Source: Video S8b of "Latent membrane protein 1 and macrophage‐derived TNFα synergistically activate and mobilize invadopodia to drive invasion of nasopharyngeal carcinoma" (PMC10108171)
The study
The authors culture nasopharyngeal carcinoma cells on a thin layer of fluorescent gelatin and test how the Epstein–Barr virus protein LMP1 and the macrophage cytokine TNFα affect invadopodia, actin-rich protrusions that can digest matrix.

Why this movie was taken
It gives magnified views from Video S8a, to follow invadopodia closely in four conditions. Cells are human NPC43 lacking the EBV genome. Columns, left to right: Control (no LMP1, no TNFα), LMP1 (stably expressed), TNFα (10 ng/ml in the matching figure), LMP1+TNFα. Top row: merge; bottom row: LifeAct alone. Red is LifeAct-mCherry (filamentous actin); green is FITC-gelatin, and loss of green reports digested gelatin. Live confocal time-lapse. No clock or scale bar is visible in the first and last frames; the text mentions a 60 h time course for this experiment, but the span and frame interval of this clip are not stated.

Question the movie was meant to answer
In each condition, how do actin-rich invadopodia behave over time, and what happens to the gelatin beneath them?

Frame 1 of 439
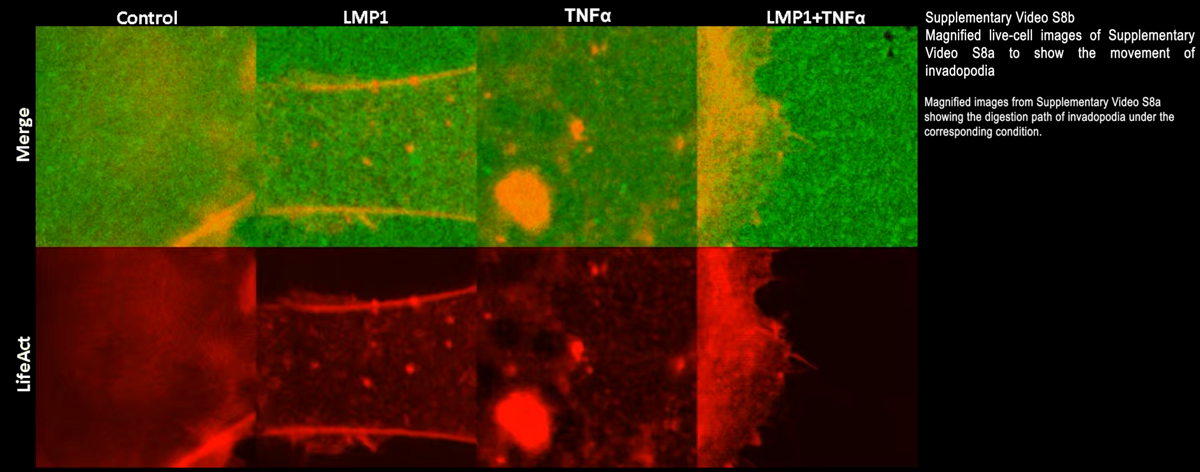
These nasopharyngeal carcinoma cells sit on a thin sheet of FITC-gelatin, with LifeAct reporting the filamentous actin they use to grip, move and probe the matrix. In invasive cells generally, Arp2/3 and cortactin build an actin core at the ventral membrane, often downstream of Src. The core then matures by recruiting proteases such as MT1-MMP, so an actin dot becomes a working invadopodium only when gelatin signal disappears beneath it. The experiment asks whether LMP1, a viral receptor mimic that signals without ligand, and TNFα, a macrophage cytokine, change this behaviour alone or together; both can activate NF-κB.

At the start, the control cell has mostly diffuse actin plus a thick bundle at one edge, without distinct puncta. The LMP1 cell is braced by actin cables along two concave edges, probably contractile, with scattered dots between them that are candidate invadopodia. The TNFα cell contains several puncta and one much larger actin-rich mass of uncertain identity. The LMP1+TNFα cell extends fine, filopodium-like spikes from a ruffled margin onto open gelatin. The gelatin is largely continuous, with no clear holes matching the puncta; a few small gaps beyond the LMP1+TNFα cell predate this clip, and their cause is unknown.

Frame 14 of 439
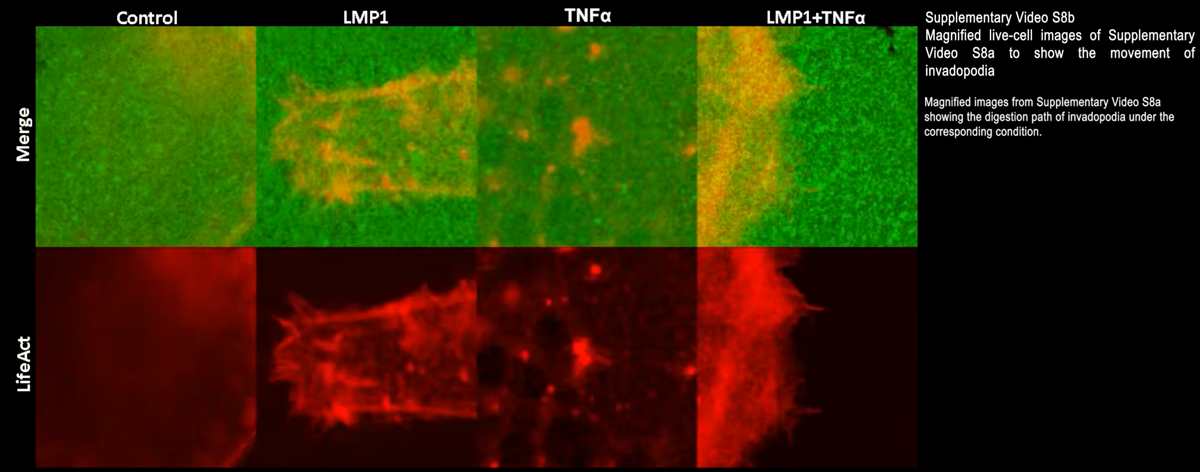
The LMP1 cell is rapidly rebuilding its actin rather than visibly digesting matrix. One end enters view and fans into spikes and ruffles, with actin arcs behind them, then draws back slightly as ruffles spread along its sides. Arp2/3-driven protrusion and myosin contraction probably compete here. Two puncta near one side cable persist for several frames while others fade, so these candidate invadopodia differ in stability.

In the TNFα cell, a large punctum stays nearly in place while changing shape, consistent with an anchored actin structure that keeps turning over. The much larger mass vanishes by frame 3, making a stable invadopodium unlikely; it may have been a bleb or passing cell fragment. Rounded LifeAct-poor areas could be vacuoles, and do not establish digestion.

The LMP1+TNFα margin repeatedly extends and withdraws fine spikes without clear net advance. The control cell's edge bundle slips largely out of view, with no puncta appearing. No condition shows a convincing new gelatin hole, so actin activity alone does not yet demonstrate proteolysis.

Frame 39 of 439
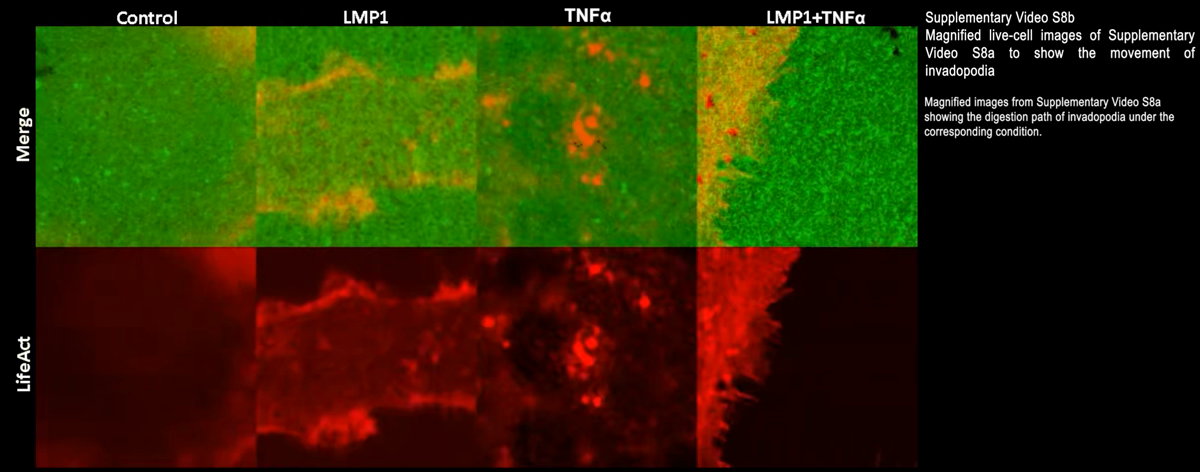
The TNFα cell is reorganising its persistent actin punctum into a multi-core cluster. The compact body becomes a short rod, then breaks up into curved, rosette-like foci in nearly the same place, with smaller puncta alongside. Repeated actin nucleation around an anchored site would explain this better than a drifting vesicle. The cluster looks like grouped invadopodia, but its proteolytic activity remains unproven: the FITC loss at frames 27–31 matches the actin outline exactly and is gone by frame 35, so bright LifeAct was masking the gelatin. Only a faint dimming around the cluster at frame 39 could be early digestion.

The LMP1+TNFα cell now withdraws much of its margin, most strongly at the lower part, leaving thin spikes that may be retraction fibres. Discrete puncta become visible behind this edge by about frame 27. Some of them also show little FITC signal in the merge, which could be digestion or masking; a hole that outlasts the actin would decide.

The LMP1 cell spreads its end out of view and swaps internal arcs for edge ruffles, while its few puncta come and go without leaving holes. The control still forms no puncta.

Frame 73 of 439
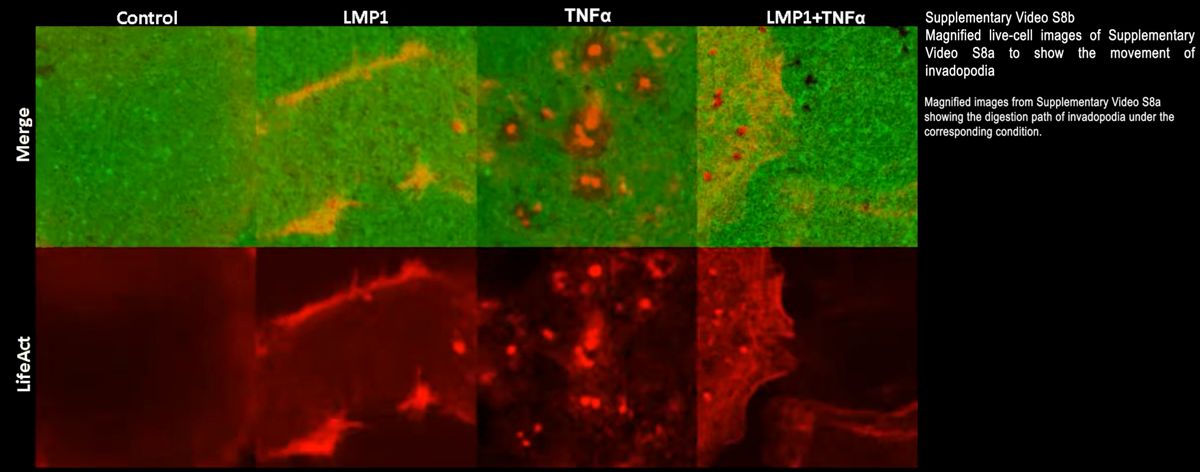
The TNFα cell now gives the first good evidence that its actin clusters are working invadopodia. FITC signal around the central cluster falls steadily from about frame 40, and around the paired foci below it and the upper punctum from about frames 44–50; by frame 73 the halos have lost roughly 30–40% of the surrounding signal. These dark halos extend beyond the bright cores, so LifeAct masking alone no longer explains them. Because the cores stay nearly in place, probably while their actin turns over, secreted or membrane-bound proteases such as MT1-MMP could erode the same spot repeatedly.

In the LMP1+TNFα cell, round puncta persist behind a margin that smooths and bulges in places, while a second actin-rich protrusion approaches from below. Tiny dark spots lie beside some puncta. From about frame 62, new holes appear at the upper margin and are left on gelatin without LifeAct, which suggests digestion, although no punctum was seen making them.

The LMP1 cell concentrates protrusion into two tufts along one edge; its few puncta leave no clear holes. The control remains without puncta on intact gelatin.

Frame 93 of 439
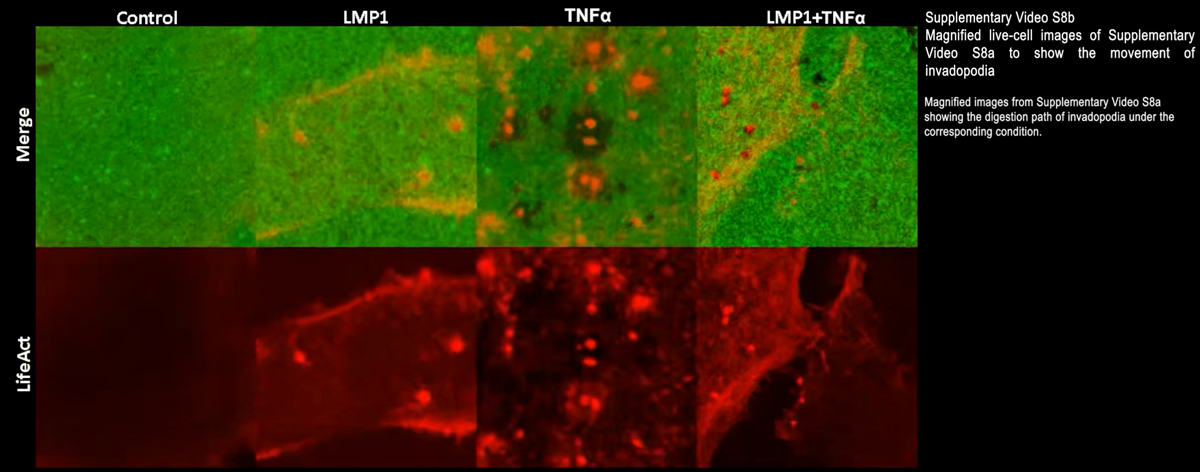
The TNFα cell now passes the test set earlier: its holes outlast the actin. Its central cluster thins from a bulky body to an arc of small foci and then to a few dots, exposing a broad FITC-poor pit where actin used to be. At the lower-left group, three puncta dwindle to about one, yet the irregular dark patch remains. Masking cannot explain this; local proteolysis can, with cores probably reassembling inside an already digested site. A large round LifeAct-rich body appears beside the cluster near frame 86 and is gone by 90, so it is probably a bleb or fragment.

The LMP1 cell loses its tufts and now holds about three puncta for much of the interval. They are more stable than before, but leave no clear pits.

In LMP1+TNFα, the neighbouring protrusion spreads up to meet the first cell, then mostly retracts by frame 93, leaving beaded strands. Puncta persist in the first cell, and the upper holes remain. Control gelatin stays intact, without puncta.

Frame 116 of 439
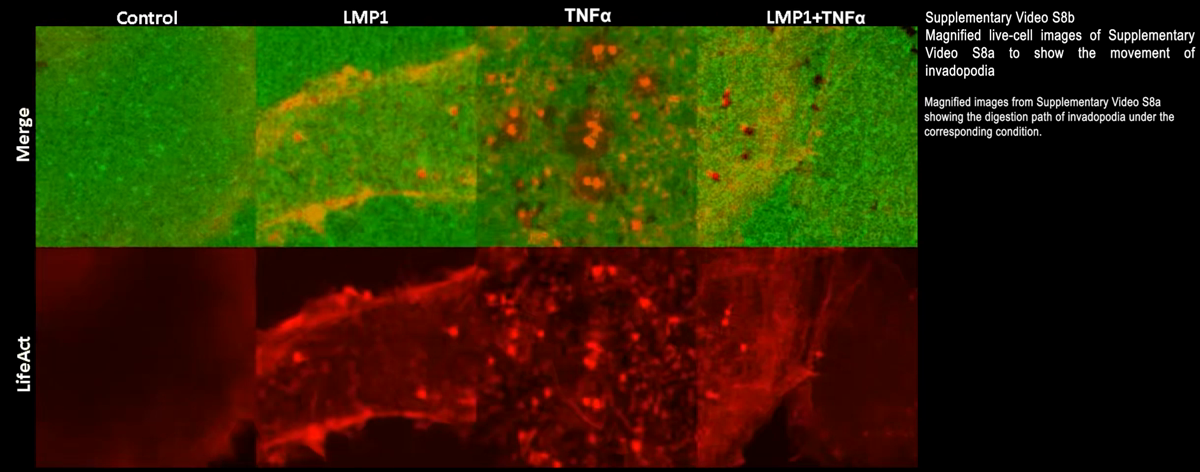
The TNFα cell keeps rebuilding actin cores inside sites it has already digested. Around frame 97, LifeAct-rich material briefly floods the central pit. By frame 101 it has resolved into compact cores that keep rearranging, while the FITC-poor halo remains. The flood may be a local actin burst or a ruffle passing over. The paired cores above and below hold their places, suggesting anchored sites with renewable actin. Short, curved LifeAct structures also multiply between clusters, without matching new holes.

In LMP1+TNFα, puncta and margin behave independently. The edge fills its concavity and straightens by frame 105 as the neighbour withdraws, then broadens as the neighbour returns. Meanwhile the main puncta barely move, and the dark spots beside or beneath some persist at nearly the same size: FITC-poor area stays near 1.3% of the field, so any digestion is slow here. The upper holes persist even as the margin spreads toward them.

The LMP1 cell alternates edge spikes and ruffles; its puncta dim by frame 116, exposing no pits. The control edge briefly re-enters, without puncta or gelatin loss.

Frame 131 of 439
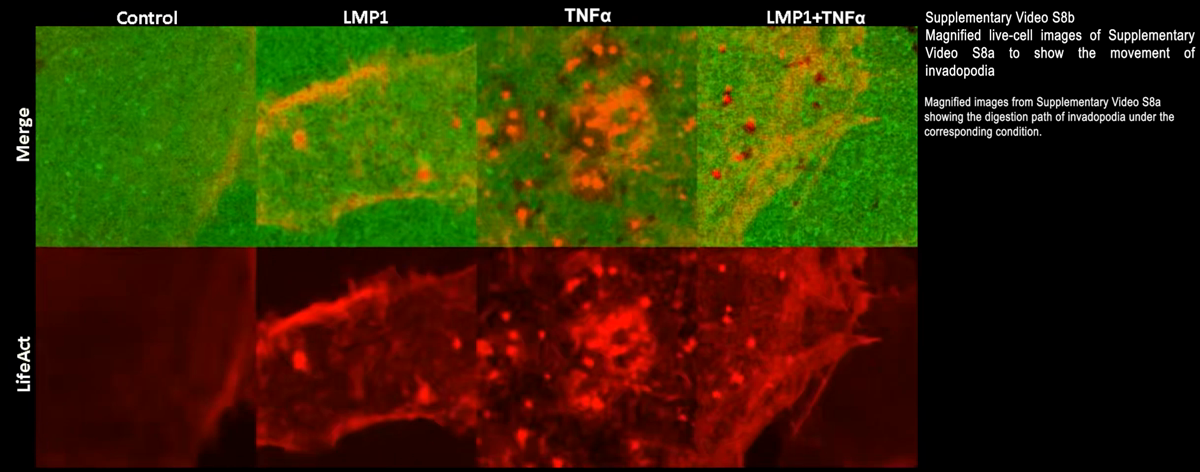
The TNFα cell keeps its digesting sites anchored while the actin around them reorganises. The short, curved LifeAct structures that crowded the cell at frame 116 largely clear by frame 123, leaving discrete cores. The central cluster resolves into a few compact cores, and the pair below holds its place inside a FITC-poor halo. Then, between frames 129 and 131, a meshwork of actin floods the area beside and partly over the central pit. It appears too abruptly to be growing invadopodia; a ruffle, bleb cortex or actin burst is likelier, as a similar patch at the upper cores at frame 126 was gone by 129.

The LMP1 cell's two main puncta brighten again in nearly the same places, so their earlier dimming was not disassembly, yet they still expose no pits. In LMP1+TNFα, the margin thins into parallel cables, then pushes outward into a pointed protrusion by frame 131, spreading over the upper holes, while puncta stay beside their dark spots. The control edge forms a thick bundle, without puncta or gelatin loss.

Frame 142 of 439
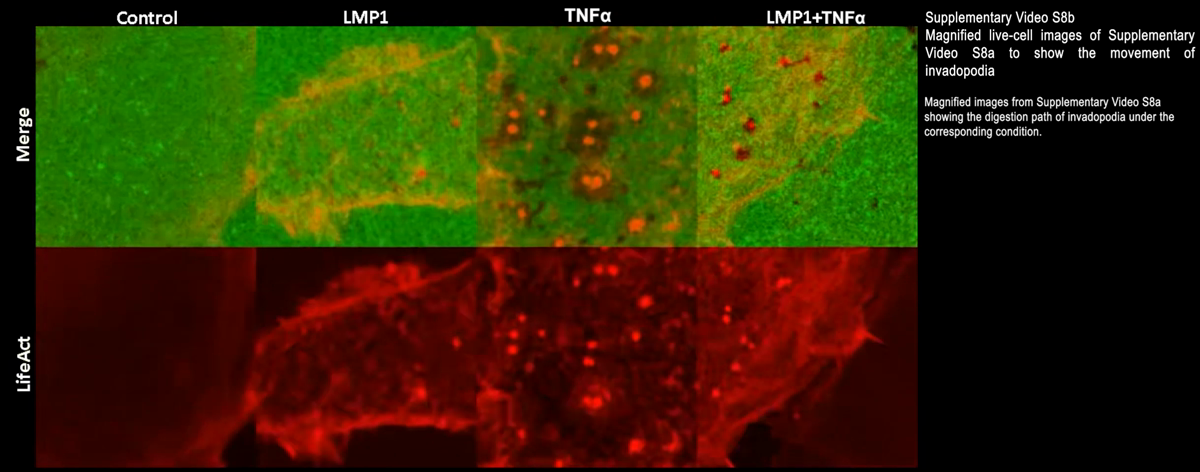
The TNFα cell sheds the actin meshwork that covered its central pit, while the cores stay in place. By frame 133 the meshwork is gone, supporting a passing ruffle, bleb cortex or actin burst. The central cores then merge and split before ending as two small dots within a much broader FITC-poor pit, so the missing gelatin records earlier actin positions. The pair below gains a diffuse LifeAct cloud, perhaps newly recruited actin around its cores.

The LMP1 cell now provides a useful contrast: its left-hand punctum fades away by about frame 138, exposing no clear pit. This structure was probably non-degradative, or digested too little to detect. The edges meanwhile ruffle and form tufts.

In LMP1+TNFα, the pointed protrusion extends into a long spike at frame 133, then retracts as the margin broadens. A new dark spot with a weak LifeAct core becomes clear below an established one, suggesting fresh digestion. The control spreads its edge mostly out of view, without puncta or gelatin loss.

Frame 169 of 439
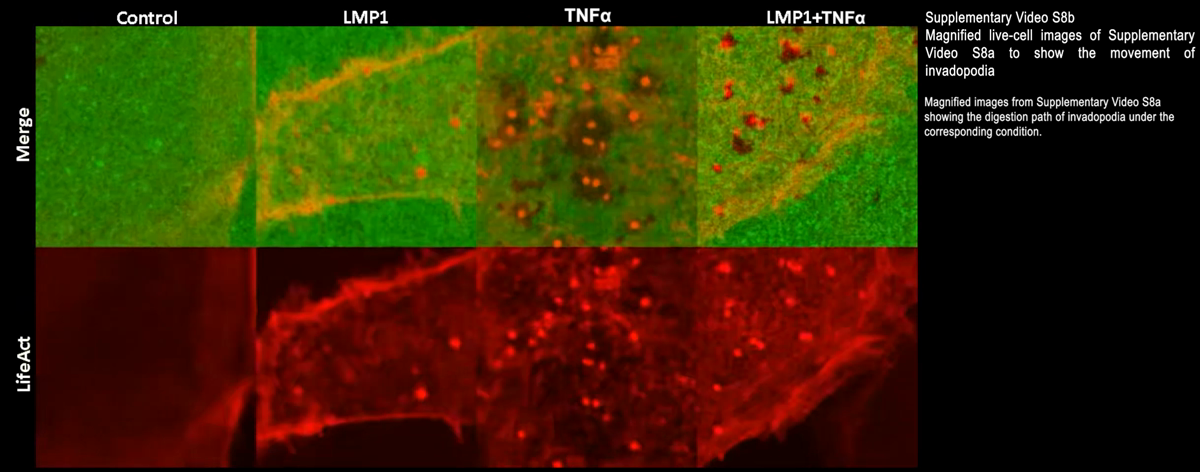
The LMP1+TNFα cell now shows digestion spreading beyond individual actin cores. Several compact dark spots become larger and irregular by frame 169, with puncta at their edges rather than filling them; the lower patch, for example, has its brightest cores on one side. Cores that shift slightly or reassemble alongside their old position, still delivering protease, would leave such a trail. The broad margin keeps ruffling independently.

In the TNFα cell, the lower central site repeats the cycle of actin build-up and loss. Its cores and surrounding cloud thicken into a bulky mass around frames 151–155, then resolve into two small dots, leaving the FITC-poor pit. More puncta also appear toward the left side and around the upper cores by frame 169, where gelatin loss looks more extensive, so digestion probably now involves more sites.

The LMP1 cell keeps two puncta in place and regains a weaker left-hand one from about frame 165, without clear pits. Persistence alone is therefore not a reliable sign of degradation. The control edge forms and shifts bundles, without puncta or gelatin loss.

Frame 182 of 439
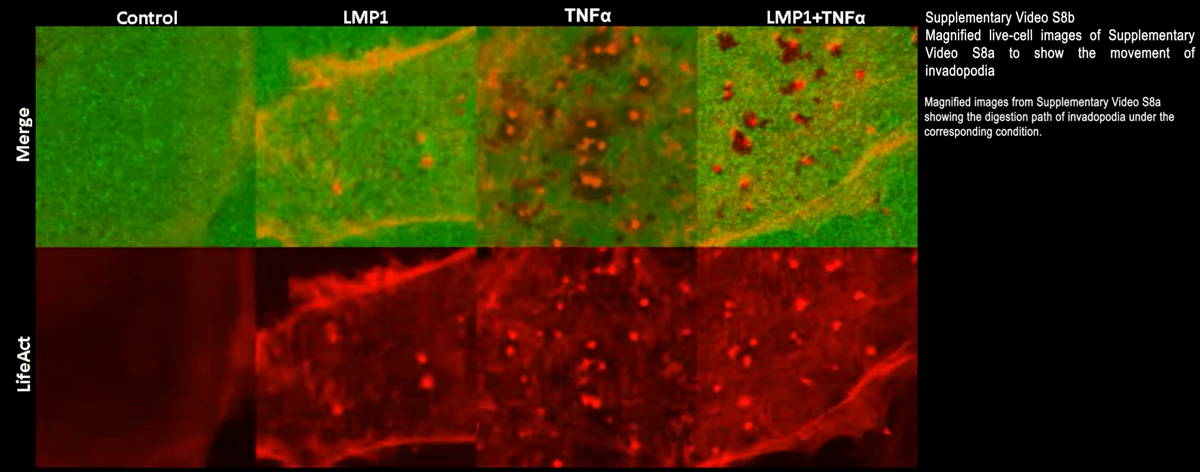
The LMP1 cell adds actin cores without visibly digesting more gelatin. The established punctum gains a close partner just above it, and the two persist through frame 182. Further left, a punctum brightens by frame 171, dims around 178 and returns near the same place, suggesting renewed actin polymerisation. None exposes a clear pit, so core assembly and degradation still look separable here. The lower edge ruffles outward at frames 171 and 175 and withdraws each time.

In LMP1+TNFα, digestion continues to spread: FITC-poor area grows by about half, to roughly 5% of the field, as older pits extend and small new ones open. The margin draws in around frame 178 and spreads again by 182 without disturbing them, so pit growth does not depend on steady edge advance. The upper-left pit keeps its irregular outline although its bright core has faded, so it is a record of past digestion.

The TNFα cell again remodels cores within old pits: a crescent of central foci at frame 171 resolves into compact dots, and the site below regains a bulkier cluster. The control edge shifts without puncta or gelatin loss.

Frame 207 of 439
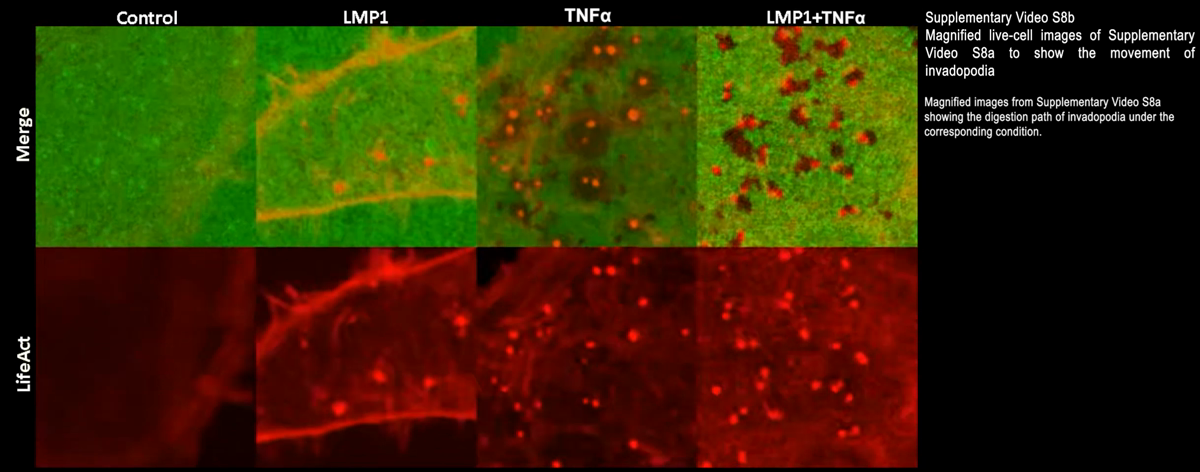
The LMP1+TNFα cell now digests gelatin at many more sites as it spreads over this area. Its lower margin moves largely out of view by about frame 195, and new puncta populate the area behind it. Dark pits then multiply and enlarge through frame 207, several with puncta along one side. This strengthens the trail explanation: cores probably shift or reassemble at the pit edge, carrying protease activity onto fresh matrix and leaving an eroded path.

The TNFα cell instead loses actin within old pits. Its central cluster dwindles to essentially one small dot inside a broad FITC-poor area, while the site below keeps two. Actin cables on the left give way to open gelatin as an edge withdraws into view, yet discrete cores persist nearby.

The LMP1 cell adds a punctum left of its established pair by frame 186, and it lasts to 207. A right-hand focus flares, dims and returns. Neither exposes a clear pit. The lower edge ruffles, then withdraws. The control edge shifts without puncta or gelatin loss.

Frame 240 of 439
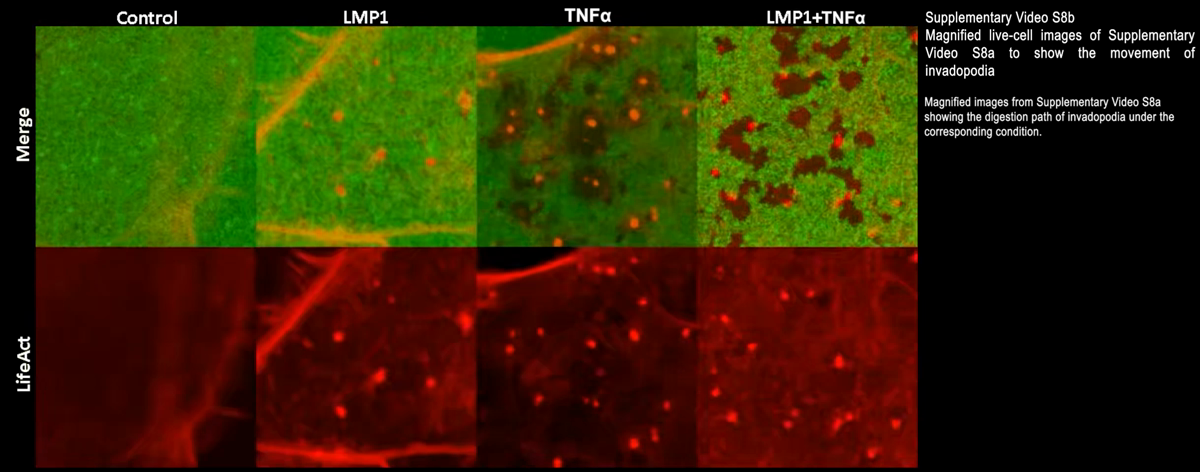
The LMP1+TNFα cell is joining separate digestion sites into connected, winding patches. Pits lengthen and merge through frame 240, including a curved track at the lower right, and bright cores often sit at their borders. This fits cores shifting or reassembling on fresh gelatin while still delivering protease. Actin is crowded around frame 223, but far fewer cores remain by frames 229–240, so many pits now stand empty: pit area records accumulated digestion, not current core number.

The TNFα cell pulls its ragged upper-left edge inward until about frame 235, as a smooth cable forms, probably contractile; the edge then spreads back. Cores nearby stay largely in place, so their anchorage seems independent of the margin.

The LMP1 cell broadens and adds a lasting core on its left by frame 223. Another near the upper edge fades by 240, while the lower-left core dims at 235 and returns. None exposes a clear pit. The control edge shifts without puncta or gelatin loss.

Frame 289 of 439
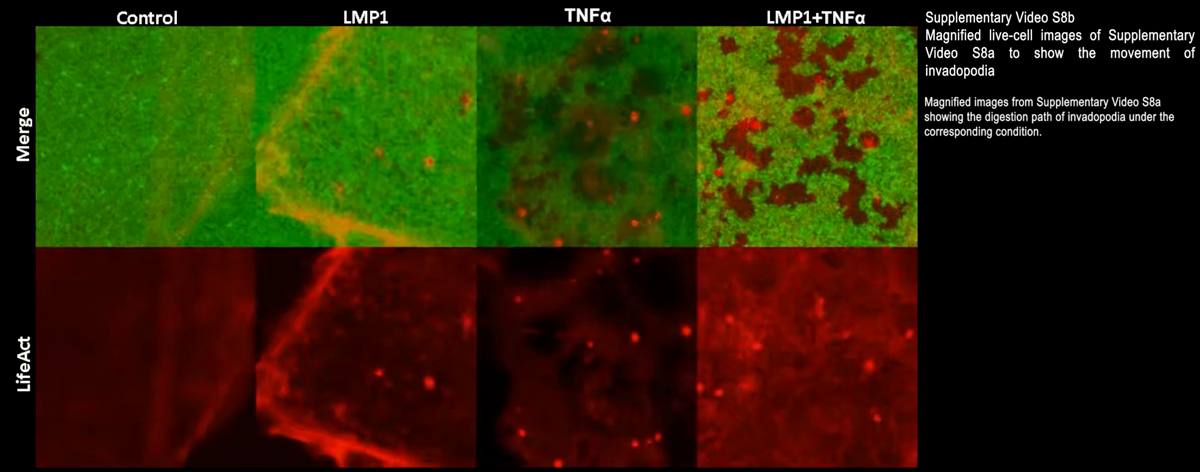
The LMP1+TNFα cell now gives its clearest view of an invadopodium cutting a path. A core on the right side of the field shifts gradually outward from frame 265 to 289, and the FITC-poor pit extends in the same direction with the core at its leading end. This supports repeated actin assembly on fresh gelatin with protease delivery, whether one core creeps or successive cores replace it. A separate pit also opens at the far lower right, where several cores gathered around frames 256–281. Older pits change less, so digestion has become more local.

The LMP1 cell now shows its first clear digestion. Beneath its long-used right-hand focus, FITC falls to about half of the surrounding signal from around frame 253, and the hole stays at frames 269–277 while the core is absent, so masking cannot explain it. A fainter loss lies under the central core. Degradation here was probably slow rather than missing. Other cores turn over without clear pits: an upper one flares at 273 and is gone by 281, and the left one fades by 289, while the central pair lasts.

The TNFα cell loses many central cores between 281 and 289 as rounded LifeAct-poor areas widen. The whole-cell view places these inside the cell, so vacuole-like bodies or lifted membrane are likelier than edge withdrawal. Its pits remain. The control still lacks puncta and gelatin loss.

